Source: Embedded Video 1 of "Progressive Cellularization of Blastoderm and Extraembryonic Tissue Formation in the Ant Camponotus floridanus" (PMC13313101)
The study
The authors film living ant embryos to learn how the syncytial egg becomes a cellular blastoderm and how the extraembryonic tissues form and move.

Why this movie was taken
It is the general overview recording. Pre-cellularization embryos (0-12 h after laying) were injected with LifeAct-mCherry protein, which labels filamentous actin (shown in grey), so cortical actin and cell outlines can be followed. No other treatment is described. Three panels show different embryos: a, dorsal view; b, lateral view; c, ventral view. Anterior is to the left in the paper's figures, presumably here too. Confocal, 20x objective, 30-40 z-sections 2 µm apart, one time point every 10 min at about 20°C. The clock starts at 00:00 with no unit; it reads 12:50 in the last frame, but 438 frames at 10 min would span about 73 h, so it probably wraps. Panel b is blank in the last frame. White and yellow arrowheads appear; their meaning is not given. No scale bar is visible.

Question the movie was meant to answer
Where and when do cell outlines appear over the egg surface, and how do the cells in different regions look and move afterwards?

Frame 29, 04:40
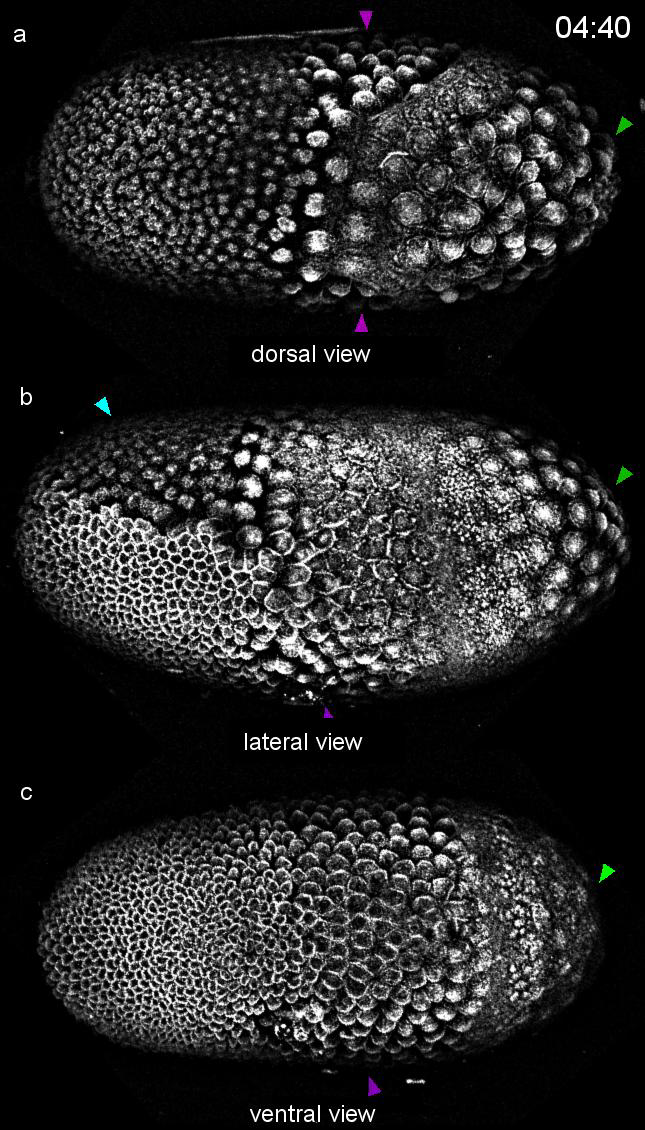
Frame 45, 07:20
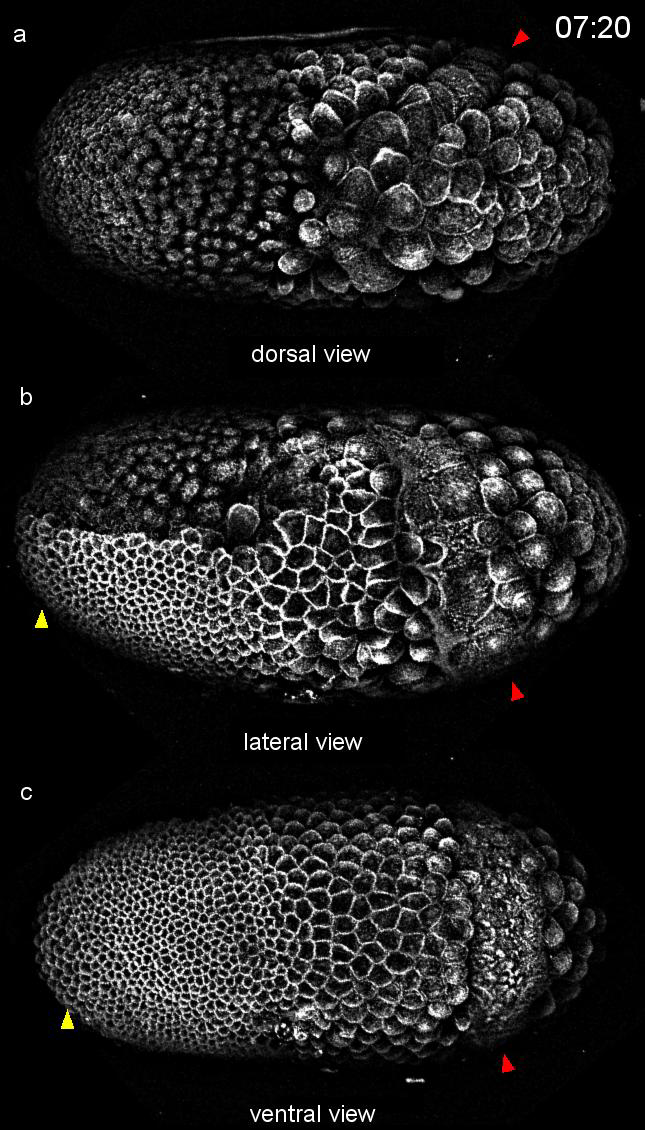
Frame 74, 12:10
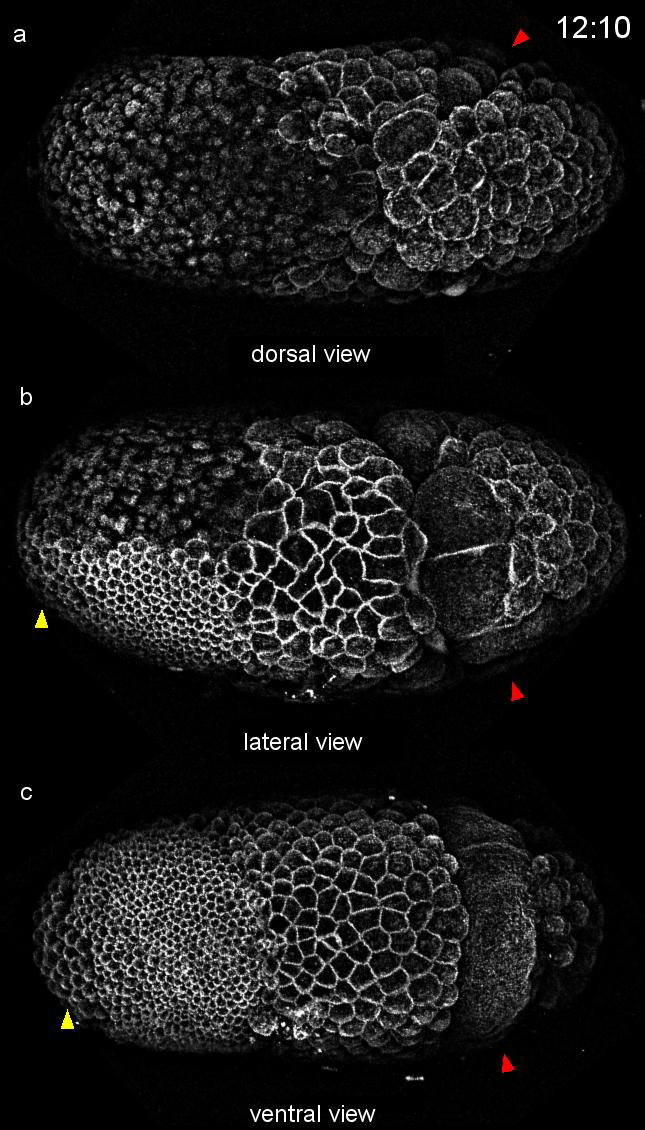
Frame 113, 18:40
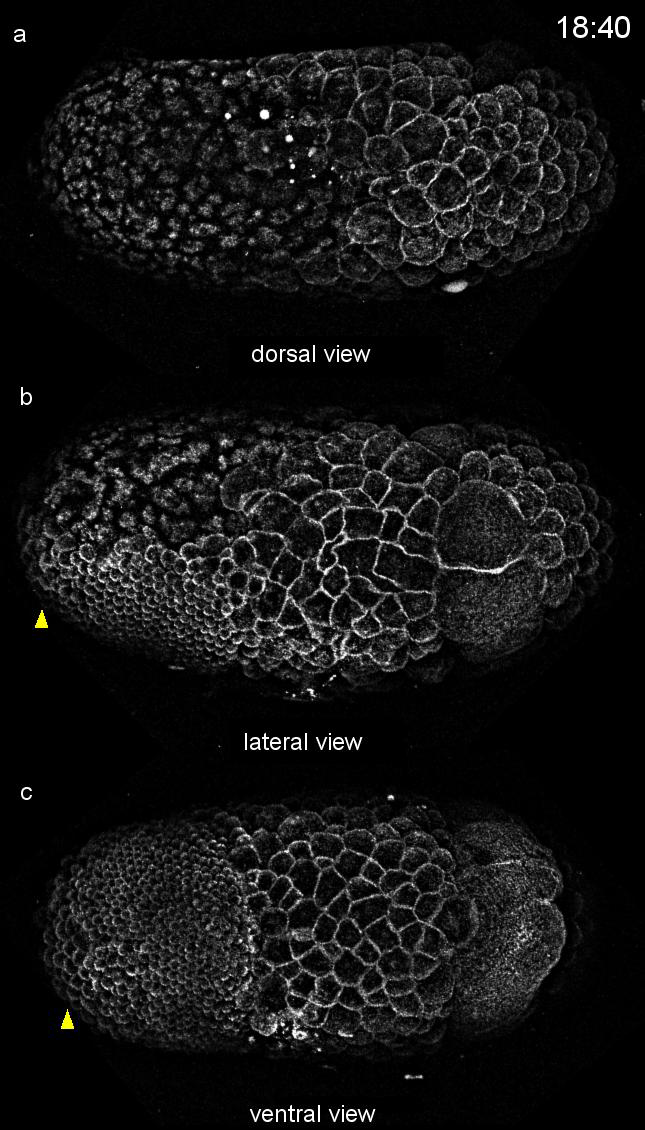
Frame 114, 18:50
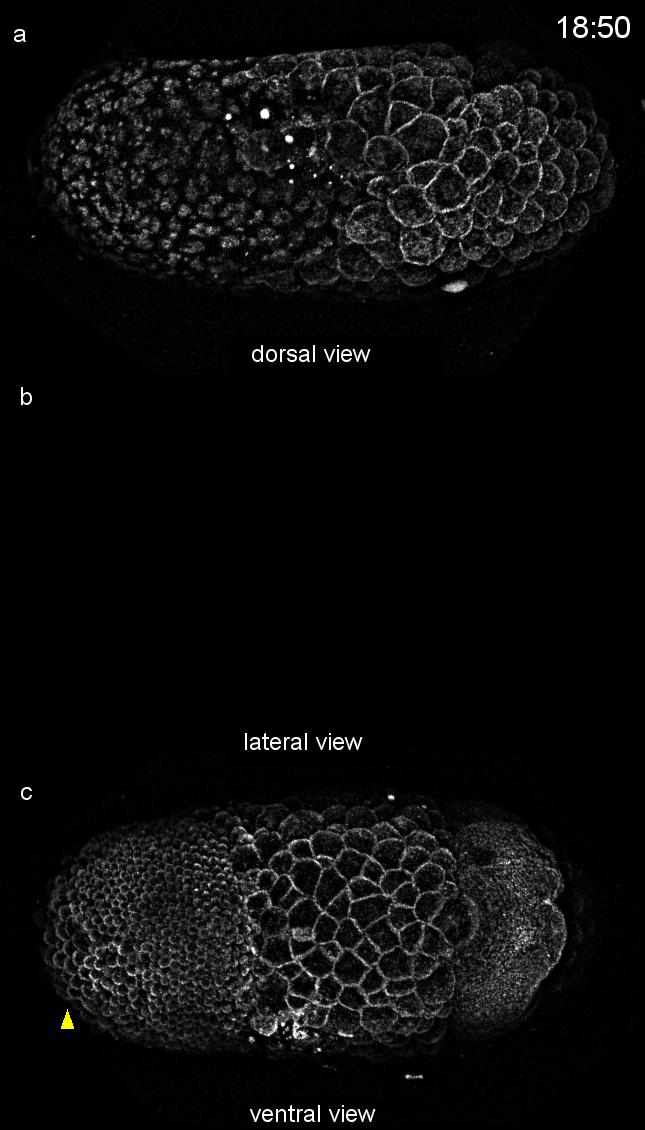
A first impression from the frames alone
Anterior-dorsal territories stay as isolated actin islands and may be a persistent syncytial field. Seen: from about 04:00 this region carries small, separate LifeAct patches with dark gaps. Neighbouring regions form outlined meshes within hours, but these patches never gain shared borders. They become lobed by 16:30-18:40 and fade into grain by about 25:00. Inference: these may be long-lived actin caps over nuclei in undivided cytoplasm, or very flat cells with only apical actin, rather than ordinary blastoderm cells. The notes accept them as separate territories but do not ask whether they are cells. A companion recording labels the region amnion, so an amnion arising without a normal mesh would be unusual.

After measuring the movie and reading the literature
Ant amnion shows actin spots, not cell outlines
In two carpenter ant embryos the future amnion shows many separate actin spots instead of a cell mesh for about 15 hours; a rough comparison with nuclei in other, fixed embryos suggests more spots than nuclei, but whether the layer is divided into cells is untested.

Nothing in these movies tests whether the anterior-dorsal layer is divided into cells: there is no membrane marker and no live nuclear marker. What follows is therefore firm on the pattern and weak on its meaning.

As the ant egg becomes cellular, the ventral germ disc forms a fine actin mesh and the belt behind it a coarse one. The anterior-dorsal surface breaks into separate actin patches with nearly black gaps at about 3-4 h and keeps that look to at least 18 h 40 min, in 2 of 2 embryos that show it. In the dorsal embryo the window has about 90-130 bright pieces and nearly no closed holes, while the ventral window has few pieces and over 200 holes. Counts alone are weak, since texture before the patches gives similar numbers. Persistence is stronger: correlation between frames goes from 0.3-0.4 to 0.7-0.86, and gap contrast sharpens about twenty-fold. The late fade is in one embryo, and by then the control mesh too is lost to dimming.

Isolated domes do not imply a syncytium: neighbouring tissues pass through domes before closing into a mesh. What is special is that no mesh follows in this view.

The first reader proposed actin caps over nuclei in undivided cytoplasm. A rough count speaks against it. One dorsal field holds 220 detected spots at 4 h and 129 at 14.5 h; the matching area of one fixed early stage 5 embryo holds about 17-25 bright nuclei by eye. After allowing for overcounting of lobed patches, the excess is about 4-10 fold. Staging is approximate, the front edge is rich in nuclei at stage 4, and spot spacing equals germ-disc spacing, so one patch per small cell is not excluded. The only independent embryo shows ring outlines and a straight border in the labelled amnion, which goes against a borderless field, although it may be sectioned deeper (inference).

I favour surface actin structures on a few stretched amnion cells, at about even odds. The paper already calls the amnion granular, with weak boundaries and 8-10 stretched cells, and colours these patches as amnion. It does not compare patches with nuclei. My searches found no other report, but I opened only the source paper, and Supporting Fig. 1 could not be viewed. The observation is sound and already described; the syncytial reading is not supported, and the patch-to-nucleus mismatch is a lead for a joint nuclear, membrane and actin recording.

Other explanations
1. Persistent syncytium with one actin cap per nucleus (first reader), about 12%. For: round caps, dark gaps, no borders in this view; dense stage 4 nuclei at the anterior edge. Against: apparent excess of spots over nuclei, outlines in SF6.
2. Partly or wholly syncytial sheet with many patches per nucleus, about 15%. For: no membrane marker; amnion outlines few and weak. Against: SF6 outlines; authors describe cellularization reaching the amnion and a continuous stage 5 epithelium, from actin and nuclei only.
3. Small ordinary cells whose dome tops alone are bright, about 18%. For: neighbouring tissues pass through the same isolated-dome stage before a mesh; spacing equals that of germ-disc cells. Against: nuclear count; no mesh for 15 h in view.
4. Cortical actin bulging over yolk globules or holes in the reticular cytoplasm of the piwi panels, about 5%; overlaps with the best explanation.
Noise or splicing: rejected by frame-to-frame correlation. Focus, projection and dimming can hide weak borders, but do not create the early contrast with the adjacent mesh.

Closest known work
PMC13313101 (the source; the only paper opened): same patches, named granules, on few stretched cells. Left as new: only the rough count of patches against nuclei, and that closure into cells is assumed.
Abstracts only, not opened: PMC6231767, Megaselia serosa becomes squamous and is coupled to yolk; no such patches in the abstract. PMC6704121 and PMC10238495, F-actin microridges on flattened epithelial cells; many apical actin structures, but a different tissue and shape. PMC9574642, review of fly amnion and serosa; nothing on this seen. Chen et al. 2025 and the classic honeybee papers cited by the source were not read.

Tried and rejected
Spot and component counts as proof of patches: rejected, since texture before patch formation gives similar numbers. Topology on panel b: contaminated by mesh. Late topology: control mesh also fails with dimming. Splitting or fusion of patches: not tracked; the fall from 220 to 129 may be enlargement, merging, flow or detection. Automatic nucleus count: figures not available to scripts. Supplementary figure images: not available. No membrane, nuclear or exchange test can be made on these movies.

